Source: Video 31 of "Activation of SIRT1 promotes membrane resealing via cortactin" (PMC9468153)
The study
The authors use a laser to injure the plasma membrane of cultured cells and of isolated mouse muscle fibres, film the response, and test what the deacetylase SIRT1, its activator resveratrol and the actin-binding protein cortactin do in membrane repair.

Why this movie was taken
It is the untreated control for a test of dietary resveratrol. A single fibre was isolated with collagenase from the flexor digitorum brevis (a foot muscle) of a wild-type mouse fed a control diet, and kept in imaging solution with 10 µM FM 1-43 (green), a membrane-impermeable dye used to measure dye influx after injury. A 1 µm × 1 µm area was irradiated with a 405 nm laser, 15 times over about 20 s. Single-channel confocal view, 100× objective. By the methods, images were taken every 5 s for 20 s before injury, during or just after the injury, then every 5 s for 4 min. No clock or scale bar is visible in the frames supplied.

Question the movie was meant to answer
How does the FM 1-43 signal in a control fibre behave over time and space around a laser injury?

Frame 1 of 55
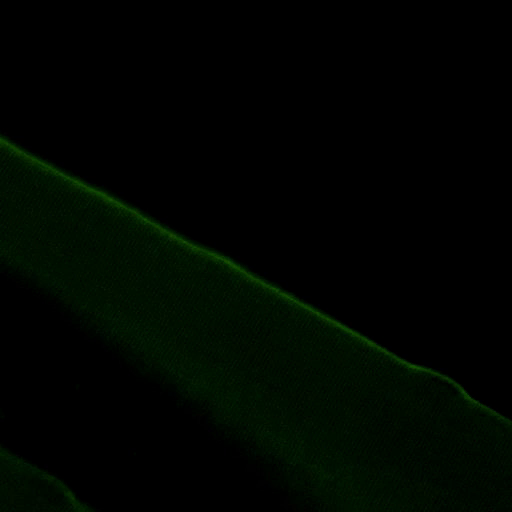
A single, giant muscle cell is at rest behind an intact sarcolemma, the plasma membrane that keeps millimolar extracellular calcium away from the contractile machinery. FM 1-43 barely fluoresces in water but brightens once its tail enters a lipid bilayer, and its charged head keeps it from crossing. It therefore marks the sarcolemma as a thin, continuous line along the fibre's sharply focused edge, while the bath stays dark. The interior is dim with very fine, regular cross-striations, probably dye in the T-tubules, the sarcolemmal invaginations that open to the outside. Mammalian fibres carry two rows of them per sarcomere, about 1 µm apart in mouse foot-muscle fibres with 2 µm sarcomeres [PMC4425971]; some autofluorescence may add to the interior signal. Further along, the membrane bulges smoothly over a low mound, possibly a peripheral nucleus or a satellite cell, though nothing here labels either. Part of a second fibre lies nearby.

The laser will breach this barrier. Dye could then reach internal membranes, chiefly sarcoplasmic reticulum and mitochondria, and light up there. In other work, calcium entering through such a wound recruits dysferlin, annexins and vesicles to patch it, so the rise should slow once the hole closes. This frame shows no bright focus or break in the edge, so it sets the uninjured baseline for that influx.

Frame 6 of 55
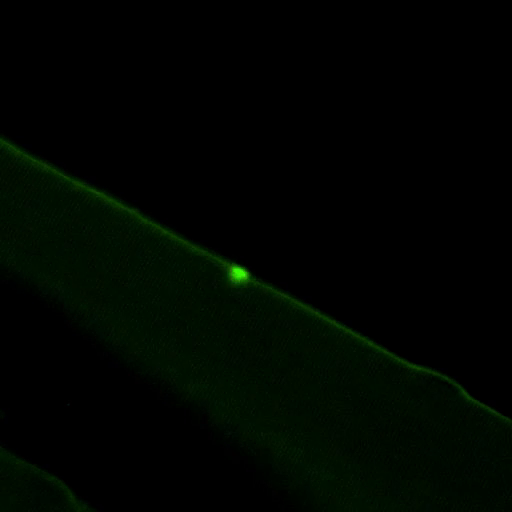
The laser has now breached the sarcolemma. For the first five frames the barrier held, with no local dye entry; in the sixth, FM 1-43 shines intensely in a compact spot at the edge, mostly on the cytoplasmic side. Dye from the bath is probably crossing the wound and partitioning into the first membranes it meets: torn sarcolemma, T-tubules, sarcoplasmic reticulum and mitochondria. That binding would hold the dye close to its entry point, which fits an interior that stays dim beyond the spot. Vesicles gathering at the wound could add to it, and so could laser-made fluorescent debris; this channel cannot separate them.

The adjoining sarcolemma looks fainter, and its gentle outward bend has flattened toward the wound, so the membrane or the cortex beneath it may be drawn in, though bleaching or a slight focus shift could explain the fading. Calcium should be entering too, yet the fibre shows no gross contraction. Whether the hole is sealing cannot be judged yet.

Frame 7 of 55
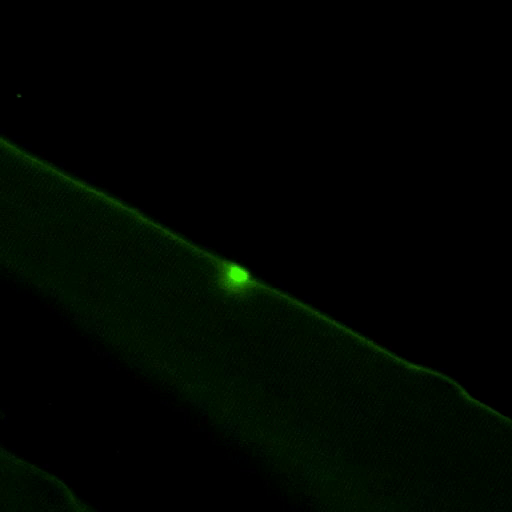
The wound is still letting FM 1-43 in, or dye already inside is still binding membrane: the saturated core, a small patch one frame ago, has roughly tripled in area, and a softer halo now reaches into the cytoplasm. The halo extends inward and somewhat along one side beneath the sarcolemma, but not into the bath. That favours dye entering the fibre over fluorescent debris alone, although vesicles gathering beneath the wound could contribute.

The halo covers only a small part of the fibre's width after one frame, about 5 s by the methods. A small molecule diffusing freely would probably have gone much further, so repeated binding to sarcoplasmic reticulum, T-tubules and mitochondria is likely slowing it and steepening the gradient. The sarcolemma beside the wound stays continuous as far as can be seen, and the fibre neither shortens nor visibly deforms: its fine striations keep their spacing and position on both sides of the wound, so damage remains local. Because the core is saturated, the halo is now the better guide to continuing influx, and nothing yet indicates sealing.

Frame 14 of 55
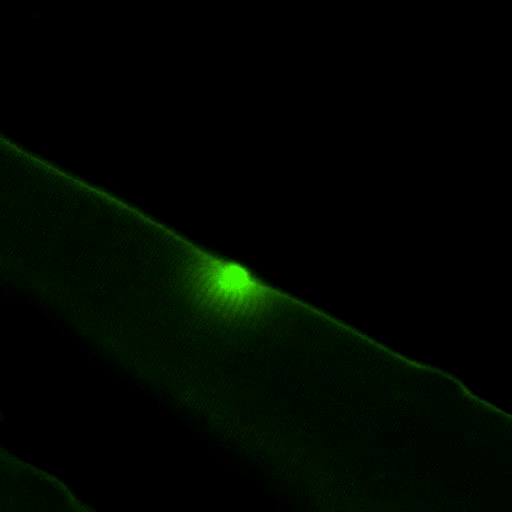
The wound is still loading the fibre with dye about 35 s on, and FM 1-43 is now revealing the internal membranes it binds. The saturated core has widened and the halo has spread severalfold, both inward and along the fibre beneath the sarcolemma, while the fibre's far side stays dim. Cross-bands have emerged within the halo at twice the spacing of the resting striations, so once per sarcomere rather than twice. The dye is therefore probably lighting a membrane compartment it could not reach from the bath, such as sarcoplasmic reticulum or mitochondria, rather than only brightening the T-tubules.

Near the wound these bands curve and converge on the core instead of running straight across the fibre. Sarcomeres there have probably shortened, pulled by calcium entering through the hole, though calcium is not imaged and torn myofibrils could also distort the lattice. The change is local: away from the wound the fine striations keep their resting spacing, so the fibre as a whole has not contracted.

The halo's front is slowing, as diffusion with binding does anyway, but the total dye signal has risen by nearly the same amount in every frame since the last note, so entry shows no sign of slowing.

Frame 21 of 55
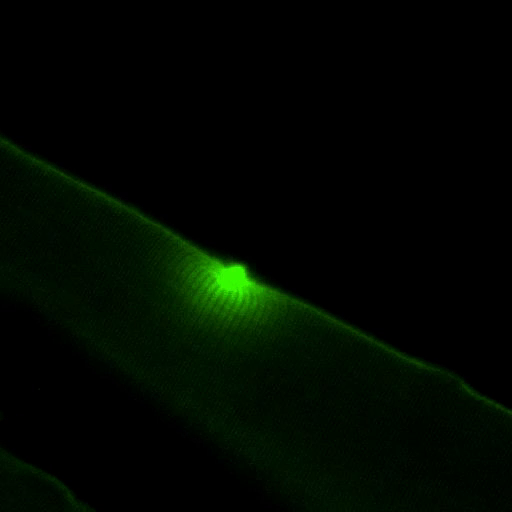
The fibre is still gaining FM 1-43 a little over a minute after injury, as fast as before, while the wound itself changes shape. The total signal has risen as much in these 35 s as in the previous 35 s. The halo has brightened and spread further inward and along the fibre, but it remains graded and well short of the far side. The saturated core has grown little. The dye now reveals more of the curved cross-bands converging on it. The bending is confined to a shallow zone, roughly four sarcomeres deep; below that the bands run straight across the fibre at their resting spacing. Local contraction remains the likely cause, though torn myofibrils could also pull the lattice in.

At the surface, the rounded core has become irregular, with a small knob projecting past the sarcolemma into the bath. This could be membrane collecting as a repair cap, as described in other work with dysferlin and annexins, or a bleb, or damaged material squeezed out. No repair protein is labelled here. The unabated rise argues against a sealed wound, but does not prove an open hole, because dye leaving the saturated core could also feed the halo.

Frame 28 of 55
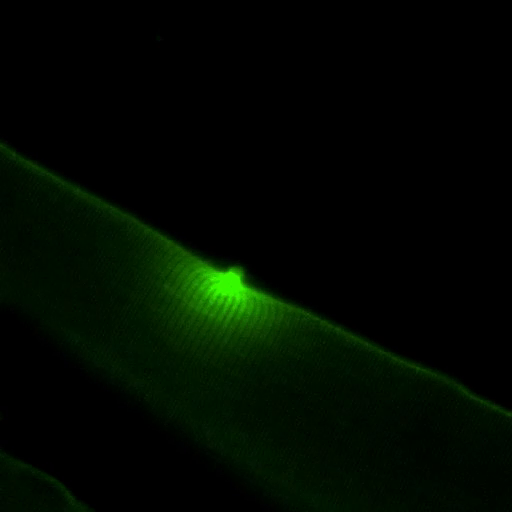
The fibre has not brought its dye signal to a plateau nearly two minutes after injury. FM 1-43 has moved deeper and further along the fibre, and many more cross-bands stand out, yet the far side remains much dimmer. The spread is gradual, with no sudden jump, as expected for dye passing from one membrane system to the next, and the total gain is close to that of the previous interval. An open hole or redistribution from the loaded core could each supply it.

The core is becoming part of the lattice: its inner margin has broken into bright streaks continuous with the converging bands, so dye is probably loading the nearest sarcomeres' membranes. Meanwhile the knob has dimmed below saturation and stands out more clearly. That fits a bleb or extruded material poor in dye-binding membrane somewhat better than a thickening repair cap. The core and edge have also shifted inward, but so has the whole imaged length of sarcolemma, by roughly one sarcomere length, while the neighbouring fibre stays put. The injured fibre has therefore moved or rolled as a unit, and the shift is not evidence of cortical contraction at the wound. The distant mound has lost its sharp outline at the same time, which fits a roll or focus change.

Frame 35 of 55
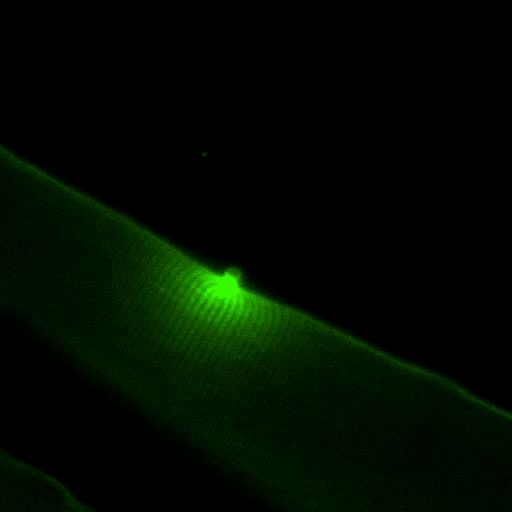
The fibre is now mainly spreading its dye inward rather than building up more at the wound, about two and a half minutes after injury. The saturated core has not enlarged, while the halo beyond it has brightened and widened gradually, bringing more cross-bands into view and beginning to lift the far side above its resting level. Dye moving from the core to sarcoplasmic reticulum or mitochondria deeper in would give this pattern. It does not mean that entry has slowed: the total signal is rising as fast as in the first minute. A leak balanced at the wound by inward loss fits best, although saturation hides changes within the core, so an emptying store cannot be excluded.

The bands still converge on the wound without straightening, so the local contraction or lattice damage has not relaxed. The knob has dimmed further into a rounded, faint lobe, probably a bleb with little internal membrane to bind dye, which further weakens the idea of a thickening repair cap. The nearby edge has again moved slightly with the core, as part of the same whole-fibre drift.

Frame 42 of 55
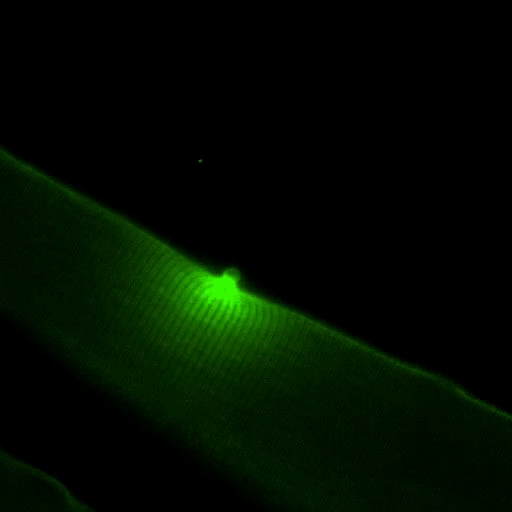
The fibre is still gaining FM 1-43 signal in its interior about three minutes after injury, at an undiminished rate and without a plateau. The halo has brightened and crept further inward and along the fibre, and its faint leading part now reaches the far side, which has risen clearly above its resting level though it remains much dimmer than the wound. The saturated inner streaks have thickened along the converging bands rather than fading, and the core has grown slightly. If the core were only draining into deeper membranes, it should eventually dim and the total should level off. Neither is happening, which leans towards dye still entering, although a store hidden above saturation could contribute.

The cross-bands are sharper and can be followed further from the wound, still bent toward it near the surface, so the distorted lattice has not relaxed; a small focus change may help reveal them.

Outside the wound, the lobe now has a rounder, sharper outline and an evenly dim interior. That is what a bleb poor in internal membranes would look like, and it strengthens that reading over a solid repair cap, though no distinct rim of dye yet marks its boundary. It has barely grown, so the surface there seems stable, but this does not show that the hole is sealed.

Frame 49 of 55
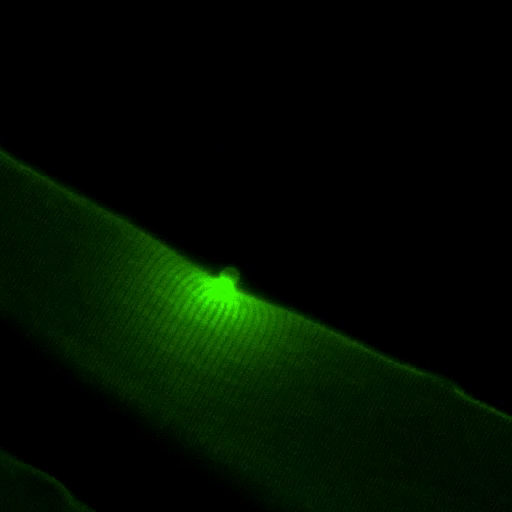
The fibre has not settled about three and a half minutes after injury: FM 1-43 is still accumulating at nearly the rate of the first minute, although the wound changes little in appearance. Each step in the halo looks small because the dye is spread over a large area, but summed over the fibre the gain in this interval almost equals that of any earlier one. The far side remains dimmer but continues to rise. The saturated core has also grown slightly. A sealed wound with redistribution alone should show a shrinking source and a flattening total, so a persistent leak is now the better explanation. A core-bound store could match it only by holding several times more dye than the display can show. In other laser-injury work, a plateau in FM 1-43 was taken as repair and an unabated rise as failure to repair [PMC7432481].

The cross-bands still converge on the wound. Their failure to straighten over minutes suggests lasting contracture or torn myofibrils rather than a brief twitch, although calcium is not imaged. The lobe stays attached, dim and rounded, perhaps marginally larger. It has neither collapsed, been shed nor filled with dye, which still fits a stable bleb. Small shifts of the core and edge look like drift or focus rather than renewed cortical contraction.

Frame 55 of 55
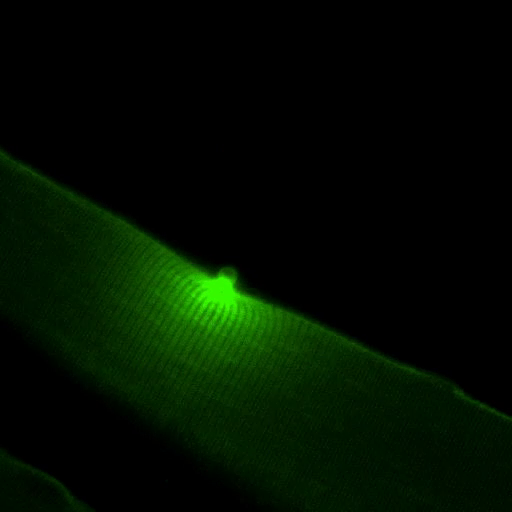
The fibre ends the recording, about four minutes after injury, with its dye signal still climbing. The rate is perhaps a seventh lower than in the previous interval, which is too little to call a plateau and could come from dye leaving the field or a focus change. FM 1-43 has brightened in the halo, the saturated core and the streaks along the converging bands are a little larger, and the far side, though much dimmer than the wound, has more than doubled its resting signal. Dye is therefore still reaching internal membranes across the fibre's width, most likely through a residual leak, with a store hidden by saturation as the alternative.

The lobe outside is a dim, sharply outlined dome with at most a faint rim, without obvious growth, which supports a stable bleb. The bands remain bent near the wound, so the lattice distortion lasts to the end. Sarcomeres far along the fibre are no shorter than before injury; if anything they are about 2% longer.

Overall, this control fibre shows a fast, local burst of dye followed by a steady, nearly linear gain that spreads as a graded halo without a plateau. The structural damage stayed local, with no contraction of the whole fibre. The dye signal gives no sign that the sarcolemma resealed within four minutes, but cannot by itself exclude it.

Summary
The sarcolemma keeps FM 1-43 and extracellular calcium out of the muscle fibre; the dye brightens in lipid, so it reports membranes reached through a wound. Through frame 5 the barrier held. The laser breached it by frame 6, leaving a small saturated spot that widened and gained an inward halo about 5 s later (frame 7). Dye then spread, probably slowed by binding to internal membranes, and by about 40 s (frame 14) revealed bands at sarcomere spacing, twice the spacing of the resting T-tubule-like striations. Close to the wound, within roughly four sarcomeres of the surface, these bands converged on it and had not straightened by the end, about 4 min after injury, suggesting local contracture or torn myofibrils. From about 75 s (frame 21) a knob protruded into the bath; by 3 min (frame 42) it was a dim, rounded lobe, probably a bleb. Total dye signal rose almost linearly from frame 7 to frame 55. The far side stayed dimmer than the wound region, although it had more than doubled by the end.

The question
The movie answers most of it. In space, FM 1-43 concentrates at the wound (frames 6 and 7), then forms a graded halo that extends inward and along the fibre (frames 14 to 55), reaching the far side from about frame 35 while remaining strongest near the injury. In time, the wound spot appears within one frame; the total then climbs at a nearly constant rate for four minutes, only about 15% slower in the last half minute, with no plateau. The halo's front slows, but the gain does not. This favours a persistent leak. Redistribution from the core alone would need a store well above the display ceiling, in a core that grows rather than shrinks; saturation prevents ruling it out, so resealing is not shown but not excluded. One control fibre also cannot show what resveratrol changes.

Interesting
1. The cross-bands bend persistently toward the wound (frames 14 to 55), yet deeper bands keep their resting spacing. Calcium may have locked only the nearest sarcomeres into contracture; torn myofibrils are an alternative. The distortion is clear, its cause uncertain. Injury with a calcium indicator, with and without extracellular calcium or a myosin inhibitor, would test this.

2. The lobe changes from a bright knob to a dim, sharply outlined dome and stays attached (frames 21 to 55). It may be a bleb that relieves pressure or isolates damaged membrane. A dye-marked rim is faint at most, so confidence that it is membrane-bounded is moderate, and its function is unknown. Z-stacks with membrane, actin and annexin markers would help.

3. The dye-revealed bands repeat once per sarcomere, whereas the resting striations repeat twice (frames 1 and 28). Mouse foot-muscle fibres have T-tubules about every 1 µm in 2 µm sarcomeres [PMC4425971], so the entering dye probably marks a different compartment, such as sarcoplasmic reticulum or mitochondria. The spacing ratio is firm, the identity a guess; co-staining for both would settle it.

4. The injured fibre shifts and its imaged profile broadens, and its distant mound flattens, while the neighbouring fibre barely moves (frames 7, 28 and 55). The out-of-focus far edge was already creeping outward before the laser fired, and distant sarcomeres lengthen by about 2% rather than shorten, so wider contraction is unlikely. A slow roll or focus change is the simplest reading; swelling could add to it. Volume imaging and unirradiated controls would test this.

